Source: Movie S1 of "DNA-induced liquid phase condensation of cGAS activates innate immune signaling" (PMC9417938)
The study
CGAS binds DNA in the cytoplasm and makes cGAMP, a messenger that switches on innate immune signalling. The authors study how cGAS and DNA behave together, using purified components in vitro and cultured cells, and how this relates to enzyme activity.

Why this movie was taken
It is part of the basic in vitro description; no cells are present. Purified full-length human cGAS (10 µM, 3% labelled with Alexa Fluor 488) was mixed with 100-bp double-stranded DNA (10 µM, 2% labelled with Cy3) and imaged by time-lapse. Four panels show the same field: top left, cGAS (green); top right, DNA (magenta); bottom left, merge of the two, where overlap looks white; bottom right, bright field. The printed clock runs from 0 to 120 min. Scale bar 10 µm. The file repeats frames: about 362 of 1084 are distinct.

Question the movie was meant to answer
How are cGAS and DNA distributed after they are mixed, and how does this change, if at all, over two hours?

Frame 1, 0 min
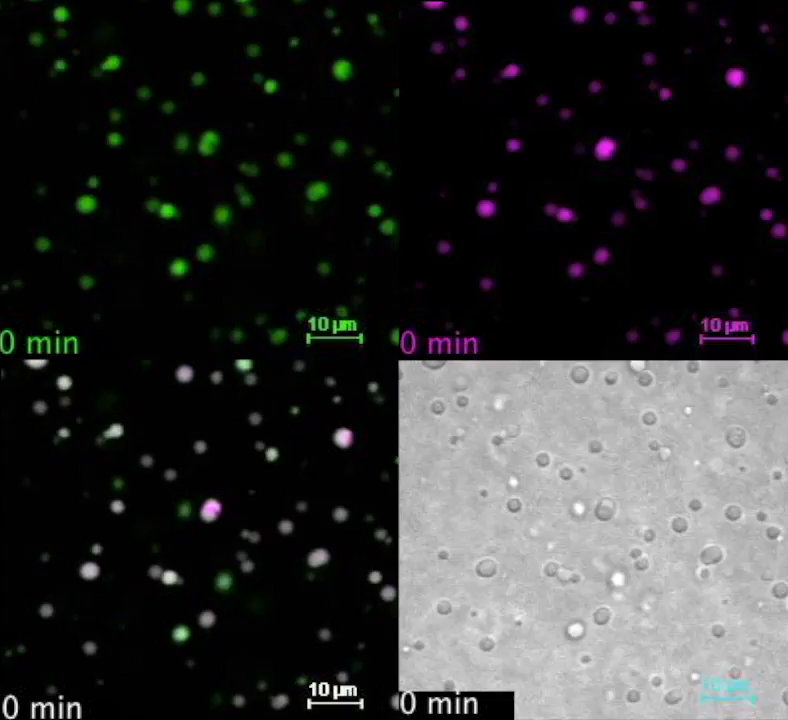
CGAS and DNA have already gathered into shared micrometre-sized bodies at clock zero, so condensation began before or during the first exposure. In cells, cGAS senses misplaced cytosolic DNA, and binding switches on its catalytic domain to make cGAMP from ATP and GTP. From structural work, each cGAS has more than one DNA-contacting surface plus a positively charged, disordered N-terminus, and a 100-bp duplex can hold several cGAS molecules. Such multivalent binding could crosslink the two into a network that separates from solution. With only purified protein and DNA here, no other cellular factor is needed.

Most bodies, roughly 1–4 µm across, carry both labelled cGAS and labelled DNA, while the surrounding solution is dark, so both partners are strongly concentrated in them. Bright field shows the same round bodies without relying on the dyes. The few that look cGAS-rich mostly match bright, out-of-focus spots in bright field, so they are probably drops still floating above the focal plane rather than DNA-poor ones.

Round outlines suggest liquid, with surface tension at work, but a still frame cannot prove it. Several bodies touch or form elongated pairs: if liquid, they should fuse and round up; if gel-like, they should stay stuck as clusters. Enzyme activity is not reported here.

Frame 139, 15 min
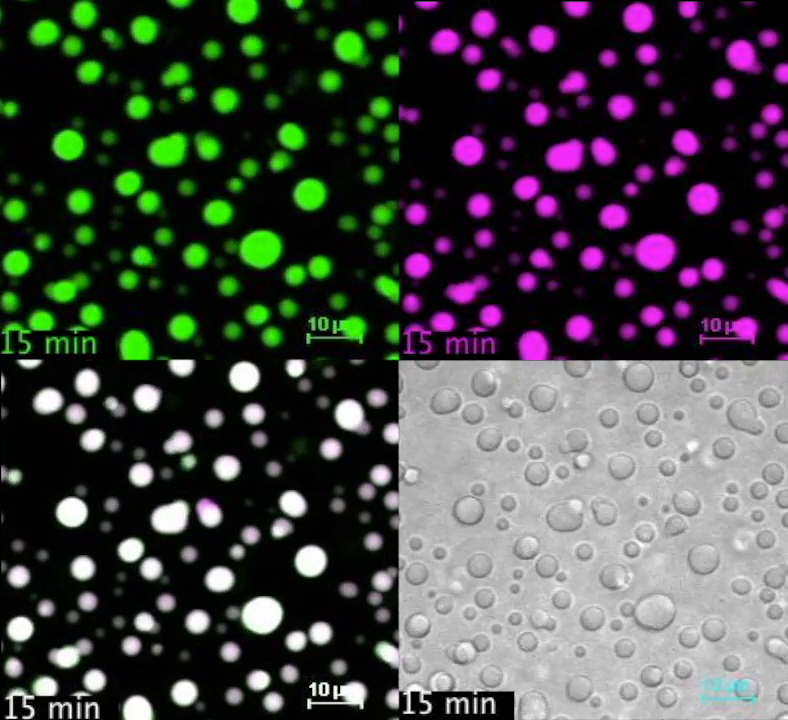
The cGAS–DNA bodies behave as liquid: touching drops merge and round up into larger ones, answering the question left open at time zero. One large drop was teardrop-shaped at 7 min, round by 9, distorted by another merger at 12 and nearly round again now, about 7 µm across. Surface tension must therefore be reshaping the cGAS–DNA network, whose bonds probably break and re-form. Relaxation within about 2–3 min suggests a fairly viscous liquid.

More drops now lie in the focal plane, probably because dense condensates keep settling. cGAS-rich, out-of-focus spots recur as drops arrive, supporting the earlier reading. Settling supplies partners for fusion; further condensation from solution may also contribute. The brighter cGAS and DNA signals partly reflect thicker drops, so they need not mean higher concentration.

One drop has kept a DNA-rich patch throughout; it may hold a poorly mixing aggregate, but most drops remain uniformly mixed.

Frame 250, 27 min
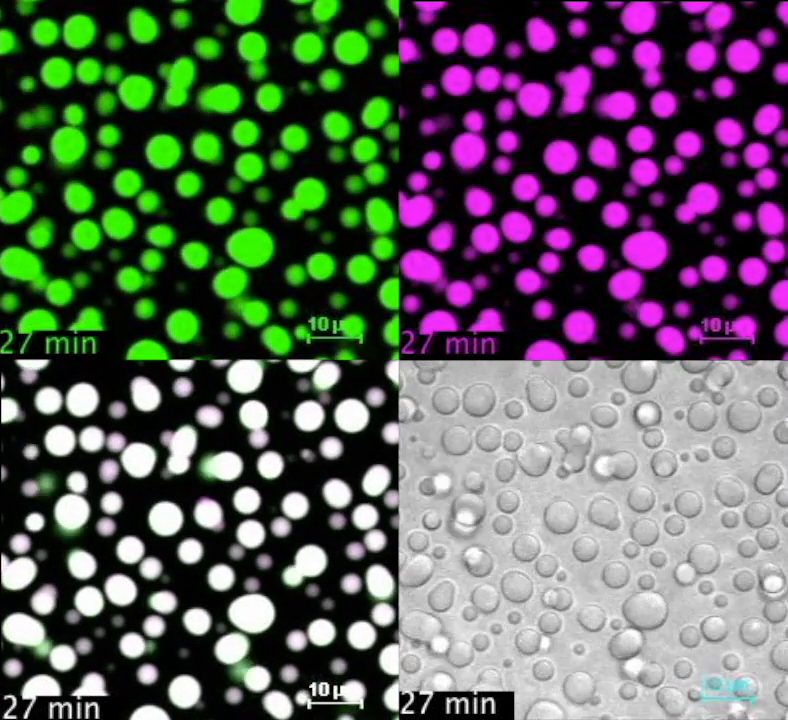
The cGAS–DNA condensates keep growing by coalescence and remain liquid at 27 min, with only a slight early slowing of their reshaping. An elongated pair in mid-field is round within about 2–4 min. The largest drop contacts a smaller neighbour at 23 min, is pear-shaped at 25 and only mildly oval now. Its elongation decays with a time constant of about 3 min, against about 2 min at 13–14 min and just over 1 min at 7–8; growth from about 5 to 7 µm accounts for only part of that.

Many settled drops hold their positions while new ones appear between or on top of them, and bright, out-of-focus drops are especially numerous at 25–27 min. Growth is therefore probably fed mainly by drops falling from above, which fuse where they land on or against others, rather than by settled drops wandering together. Small drops persist beside large ones, so transfer of molecules from small to large drops is not evident.

The DNA-rich patch has shrunk to a faint rim, weakening the idea of a permanent aggregate: cGAS and DNA may be slowly mixing there, although near-saturated signal could hide residual differences.

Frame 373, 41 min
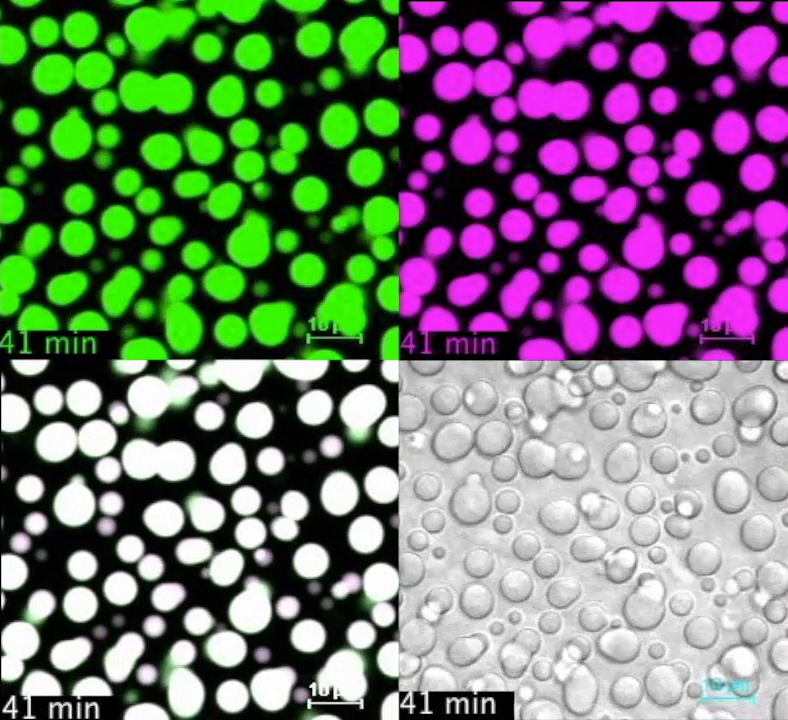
The cGAS–DNA condensates are still liquid and still coarsening by fusion: fewer, larger drops now cover more of the surface. Many drops are caught mid-merger, and the largest has gone from round to teardrop-shaped after another drop joined it at about 38 min. Bright, out-of-focus bodies keep appearing where such mergers begin, supporting settling as the main supply.

The mergers suggest two steps. Two drops that formed side by side are almost touching at 34 min, touch by 36–38 and share a broad neck only now, so rupture of the solution film between neighbours may add a delay. Once joined, a smaller elongated pair at 36 min is compact by 41. Larger drops should relax more slowly even at constant viscosity, but a small merger about 5 µm across is now rounding with a time constant near 3 min, where a drop of the same size took just over 1 min at 7–8 min. Size cannot explain that difference, so the cGAS–DNA liquid is probably thickening.

Small drops beside large ones have kept their size, still giving no sign of ripening. The DNA-rich patch is no longer distinguishable, consistent with mixing, though saturation remains a caveat.

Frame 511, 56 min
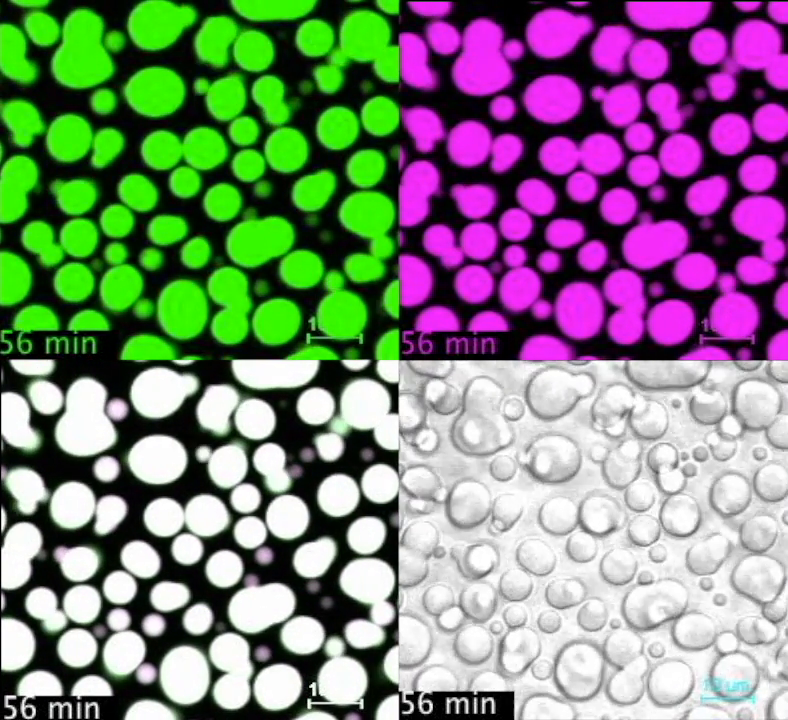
The cGAS–DNA condensates are still fluid and coarsening, but reshaping now takes longer. The pair sharing a broad neck at 41 min becomes capsule-shaped by 46 and oval by 48–51, yet remains slightly elongated at 56, about 11 by 9 µm. Surface tension is still pulling it toward a sphere, with a time constant of about 9 min rather than the 1–3 min seen for the largest drop in the first half hour. Fusion time is expected to rise in proportion to drop radius (PMC8514506), but per unit of size this pair is still about two to four times slower than those earlier mergers. A more viscous network is therefore likely; drag from the glass could add to it.

Joining can also be slow. Two neighbours in mid-field lie nearly edge to edge from about 46–48 min and remain distinct at 56, supporting a delay while solution between them drains. Another pair joins by 43 min, then takes in a third drop from 51 min before it has rounded up.

Mergers now overlap in time, so irregular outlines accumulate without implying arrest. Isolated small drops persist, and cGAS and DNA remain together throughout.

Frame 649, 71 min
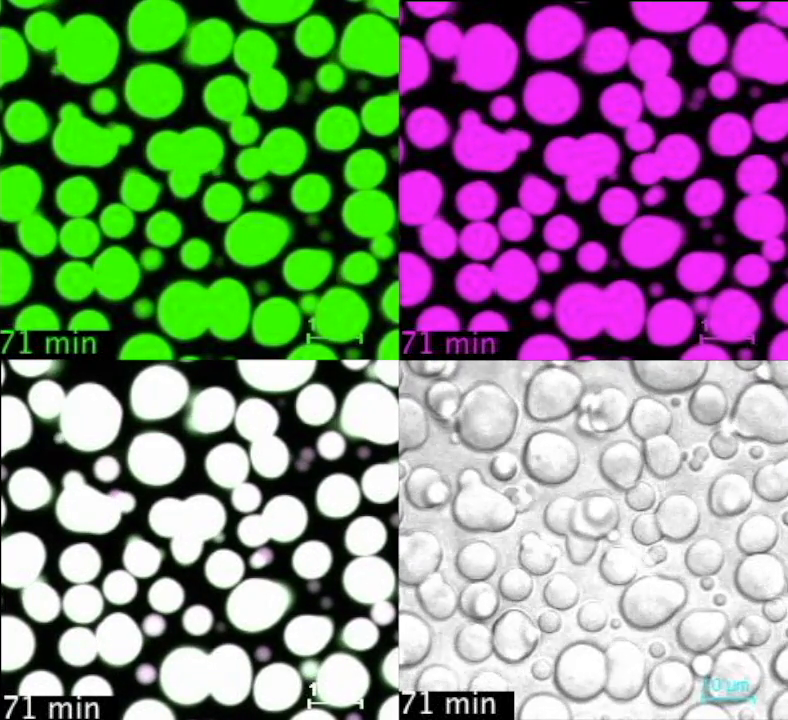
The cGAS–DNA condensates remain liquid at 71 min, and slow relaxation is still running to completion. The oval drop left at about 11 by 9 µm is now almost round, and a snowman-shaped pair has become a nearly round drop about 12–13 µm across. Both needed time constants of roughly 8–9 min; per unit of size that is two to four times slower than mergers in the first half hour, so size alone does not explain the delay and gradual thickening is likely. Spread has nearly stopped: drops cover about 61% of the field, against 58% at 56 min and 35% at 28.

The mid-field pair that had stayed distinct is bridged at about 60–62 min, some 13–15 min after near-contact and just as an out-of-focus drop lands at the junction. Its neck is broad by 66–67, and a third drop joins by about 69–70. This fits a slow film-rupture step that an arriving drop may help over. A vertical pair becomes capsule-shaped by 64 min, then itself fuses with a large neighbour.

Settling still supplies material: an out-of-focus drop at 66 min precedes a new lobe at 69. Small settled drops look DNA-rich, whereas arriving drops look cGAS-rich; this height-linked reversal suggests a focal offset between channels rather than different compositions. Isolated small drops still persist without evident ripening.

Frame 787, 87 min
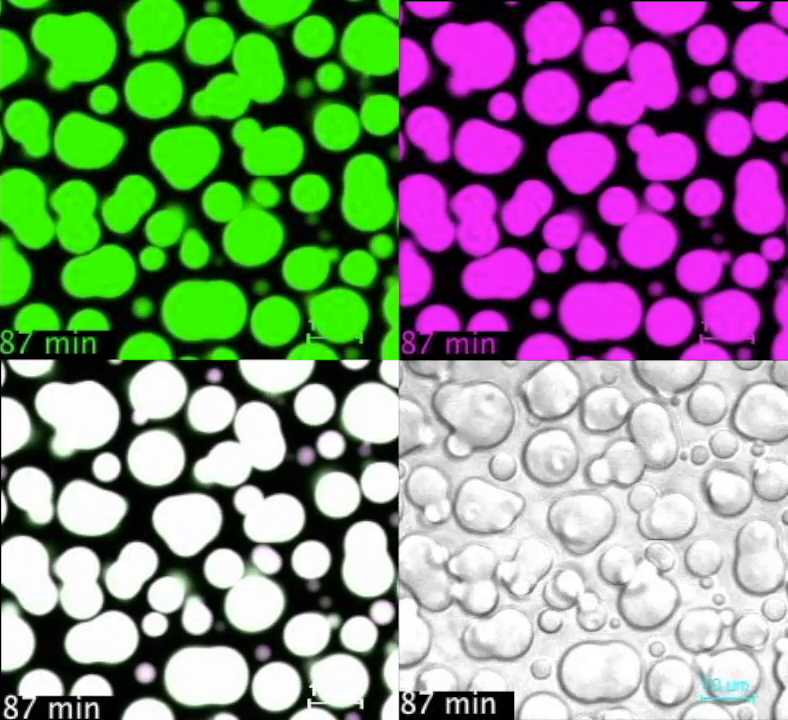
The cGAS–DNA condensates still fuse and flow at 87 min, but they now reshape slowly enough to show thickening. Two mid-sized drops, each about 6–7 µm, join around 76–79 min and still have a clear waist at 87. A pair of about the same size that shared a neck at 41 min was already a waistless oval of about 11 by 8 µm by 48, so size does not explain the difference. A more viscous network, perhaps with longer-lived cGAS–DNA contacts, is the likely reason; glass drag or flattening on the surface could add to it.

Surface tension still acts: the three-lobed drop is now a rounded triangle, and the large snowman-shaped pair is a capsule about 16 by 11 µm.

Out-of-focus, cGAS-bright arrivals keep becoming lobes on settled drops, notably at 79–84 min. One joins a drop around 81 min, just before that drop fuses with its capsule-shaped neighbour, so settling may promote bridging as well as supply material. Isolated small drops persist, and cGAS and DNA remain together.

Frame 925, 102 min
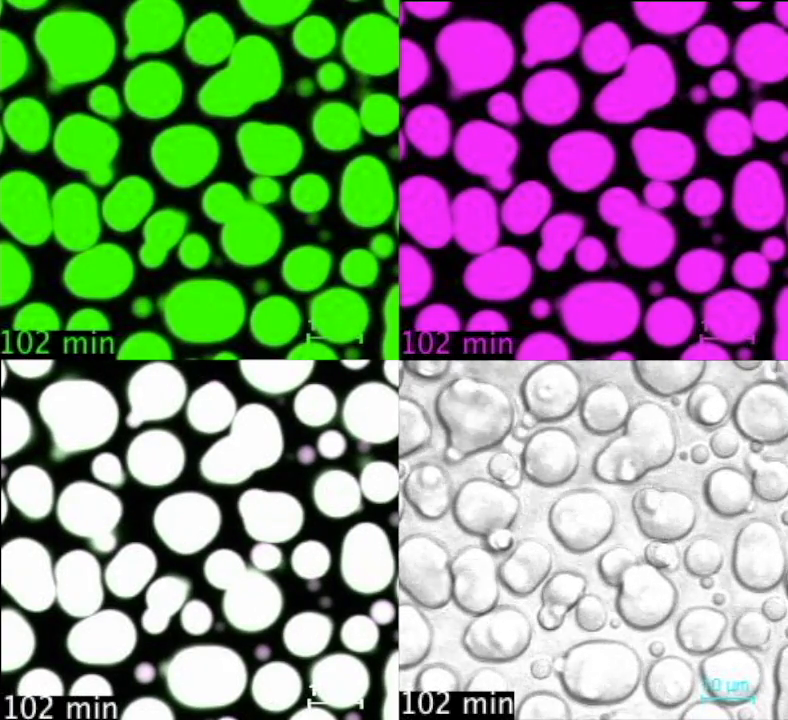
The cGAS–DNA condensates remain liquid at 102 min, and the slow pair that hinted at thickening has nearly lost its waist, about 20 min after joining. Its network has therefore not set into a gel, but it relaxes several times more slowly than the similar-sized pair at 41–50 min. Another merger of that size went from an aspect ratio of 1.6 at 88 min to 1.4 only by about 102; the earlier pair made the same change in about 3 min. Thickening is thus the best explanation. The rounded triangle is now almost round, and the large capsule has shortened to an oval of about 15 by 12 µm.

Arriving drops continue to feed and probably trigger mergers: an out-of-focus haze lies between two neighbours from 87 min, before they join at about 98–100. A new arrival at 92–94 min becomes a lobe on the drop above it by 102. One small drop touches its neighbour at 89 min and leaves only a slight point, so it is lost by fusion rather than by dissolving. Two large drops at the left edge stay nearly edge to edge without joining, as expected if film rupture is slow.

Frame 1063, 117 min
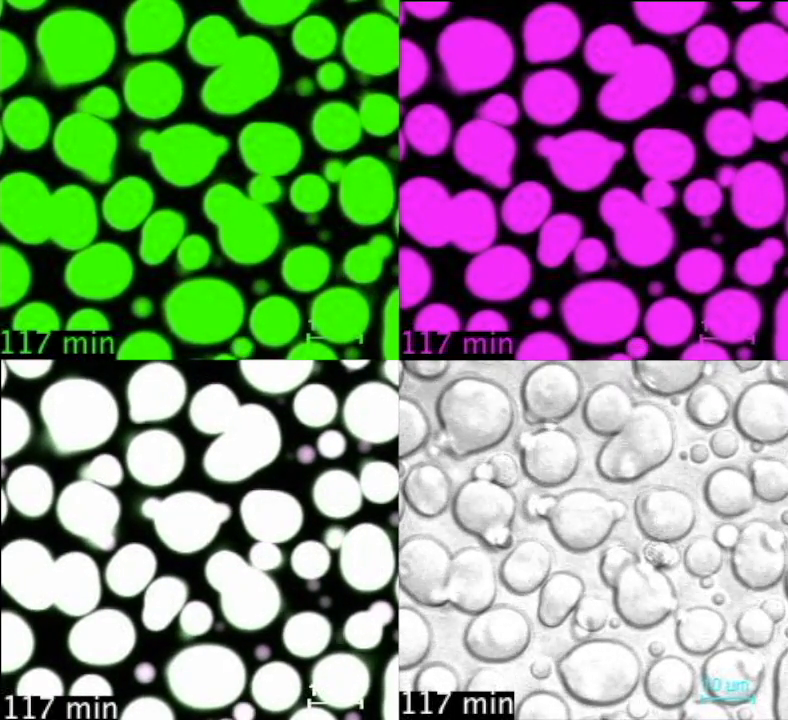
The cGAS–DNA condensates are still liquid near two hours, but they reshape more than ten times more slowly for their size than in the first minutes. Mergers of about 9–13 µm are losing their elongation with time constants of some 30–45 min, as expected if the network has thickened. Two arriving drops, each about 2–3 µm, reach a 12 µm drop in mid-field at 105–107 min and join it by about 109, yet both remain as tapering knobs at 117. Early mergers of small drops rounded up in a few minutes. Longer-lived cGAS–DNA contacts could explain the delay; attachment to the glass, or lobes held at a different height, could add to it.

Flow has not stopped. The left-edge pair finally joins by about 107–109 min after some 20 min of near-contact, as an arriving drop appears beside the junction, supporting slow film rupture. The kidney-shaped drop fuses with its neighbour over the same period, and the pair joined at 98–100 has widened its neck into a pear shape. New drops still arrive at 115–117 min, so settling continues, while isolated small drops persist. cGAS and DNA remain together, coarsening by fusion throughout.

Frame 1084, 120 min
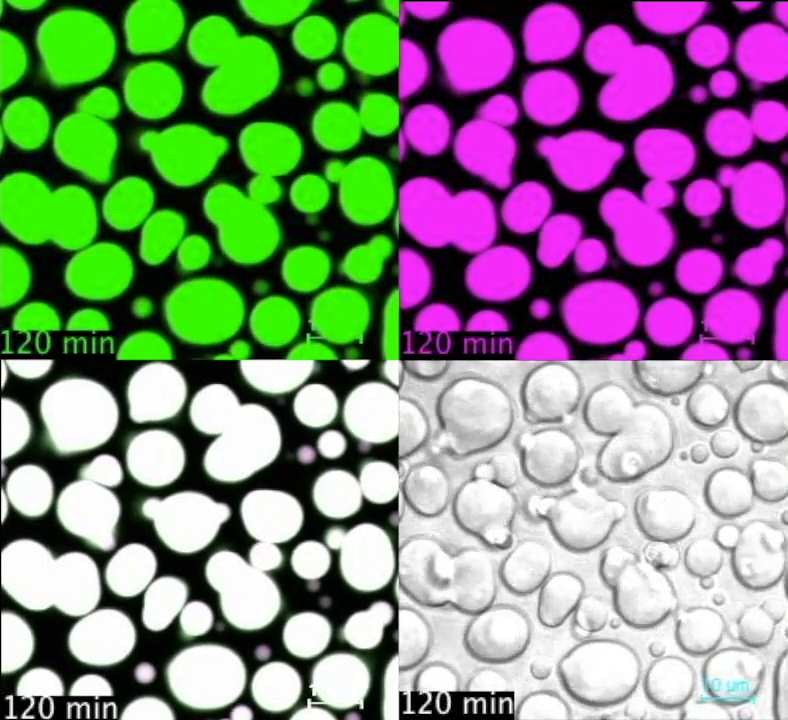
The cGAS–DNA condensates end the two hours still taking in new material, though their in-plane outlines barely change over these last three minutes. Bright field shows a ring appearing over the left-edge pair at about 119 min and broadening into a crescent within a minute. Another ring appears over the kidney-shaped drop, and a fresh body lies above the mid-field drop at 120. These are probably drops landing on settled ones and perhaps beginning to merge, but saturated fluorescence hides whether their contents mix.

The two knobs on the mid-field drop remain about 11 min after joining, in keeping with a thickened liquid, though glass drag or lobes at another height could contribute. Several necks remain unfinished, so the system is still coarsening rather than at equilibrium.

Across the movie, cGAS and DNA stay together in drops that grow mainly by fusion, mostly in the first hour. Their shapes keep relaxing to the end, but the time needed per unit of size rises more than tenfold. This shows slowing flow, without measuring viscosity or internal exchange directly; cGAMP production is not measured.

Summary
CGAS and DNA condense together into dense liquid drops, probably because each cGAS binds DNA at several sites and each duplex binds several cGAS molecules. At 0 min, shared bodies of about 1–4 µm are already present. They grow mainly by fusion: touching drops share a neck, and surface tension pulls them towards round. Out-of-focus drops keep appearing and then joining settled ones, so settling from above probably feeds growth.

By 27 min many settled drops are 5–8 µm across, and small mergers round up within minutes. Most growth falls in the first hour: drops cover about 2% of the field at 0 min, 35% at 28, 58% at 56 and 61–62% from 71 min on. By 71 min drops are fewer and larger, with many caught mid-merger. Some neighbours sit nearly edge to edge for about 6 to 20 min before joining, as if solution between them must first drain.

At 102–120 min fusion continues, as in the left-edge pair, but reshaping is very slow: the large oval goes only from about 15.6 by 11.7 to 14.9 by 11.8 µm. Relaxation time per micrometre of drop diameter rises steadily, from about 0.25 min at 7–8 min to 0.5 at 34–40, 0.7–1.3 at 42–63 and about 3 after 76 min. Drops are therefore fluid early on and flow more than ten times more slowly by the end, without stopping.

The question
After mixing, cGAS and DNA are concentrated in the same micrometre-sized drops and stay together for two hours, while their drops enlarge by fusion and the surrounding solution stays dark. The movie answers this clearly. The 0 min frame shows shared bodies, 27 min shows rounded growth, 71 min shows necks and mid-merger shapes, and 102 to 120 min shows the left-edge pair joining. Bright field shows the same bodies without relying on the dyes.

It answers only partly how fluid the drops are: fusion shapes show flow slowing with age, but internal exchange was not measured and saturated signal hides internal mixing. The onset of condensation was missed. Enzyme activity is not addressed, and cells are absent.

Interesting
1. Fusion slows with age, not just with size. Two mergers of about 9 µm show it: one went from an aspect ratio of 1.6 to 1.3 in about 5 min at 45–50 min, the other needed about 20 min from 88. The network may thicken as cGAS–DNA contacts last longer, or drops may spread on the glass. The slowing is clear, but its cause is uncertain. In other work, cGAS–DNA drops recovered well from bleaching within 30 min of mixing (PMC10545747), while human cGAS condensates on DNA have also been called gel-like (PMC13228216, preprint). FRAP at several ages, and fusion of suspended drops in optical tweezers or on passivated glass, would separate these.

2. Close neighbours wait many minutes before joining, and arriving drops often precede fusion, as at the mid-field pair at about 60 min. A draining film, or charged cGAS or DNA at the surface, could resist contact. Confidence is moderate, because gaps near the glass may mislead. Confocal z-stacks with varied salt or cGAS:DNA ratio would test this.

3. Isolated small drops persist beside large ones; one of about 1.5 µm, unsaturated, keeps its size and brightness from 57 to 120 min. Ripening may be slow because little free cGAS or DNA exchanges through solution. Confidence is moderate, as two hours may be too short. Volume measurements, and mixing drops labelled with different dyes, would test exchange.

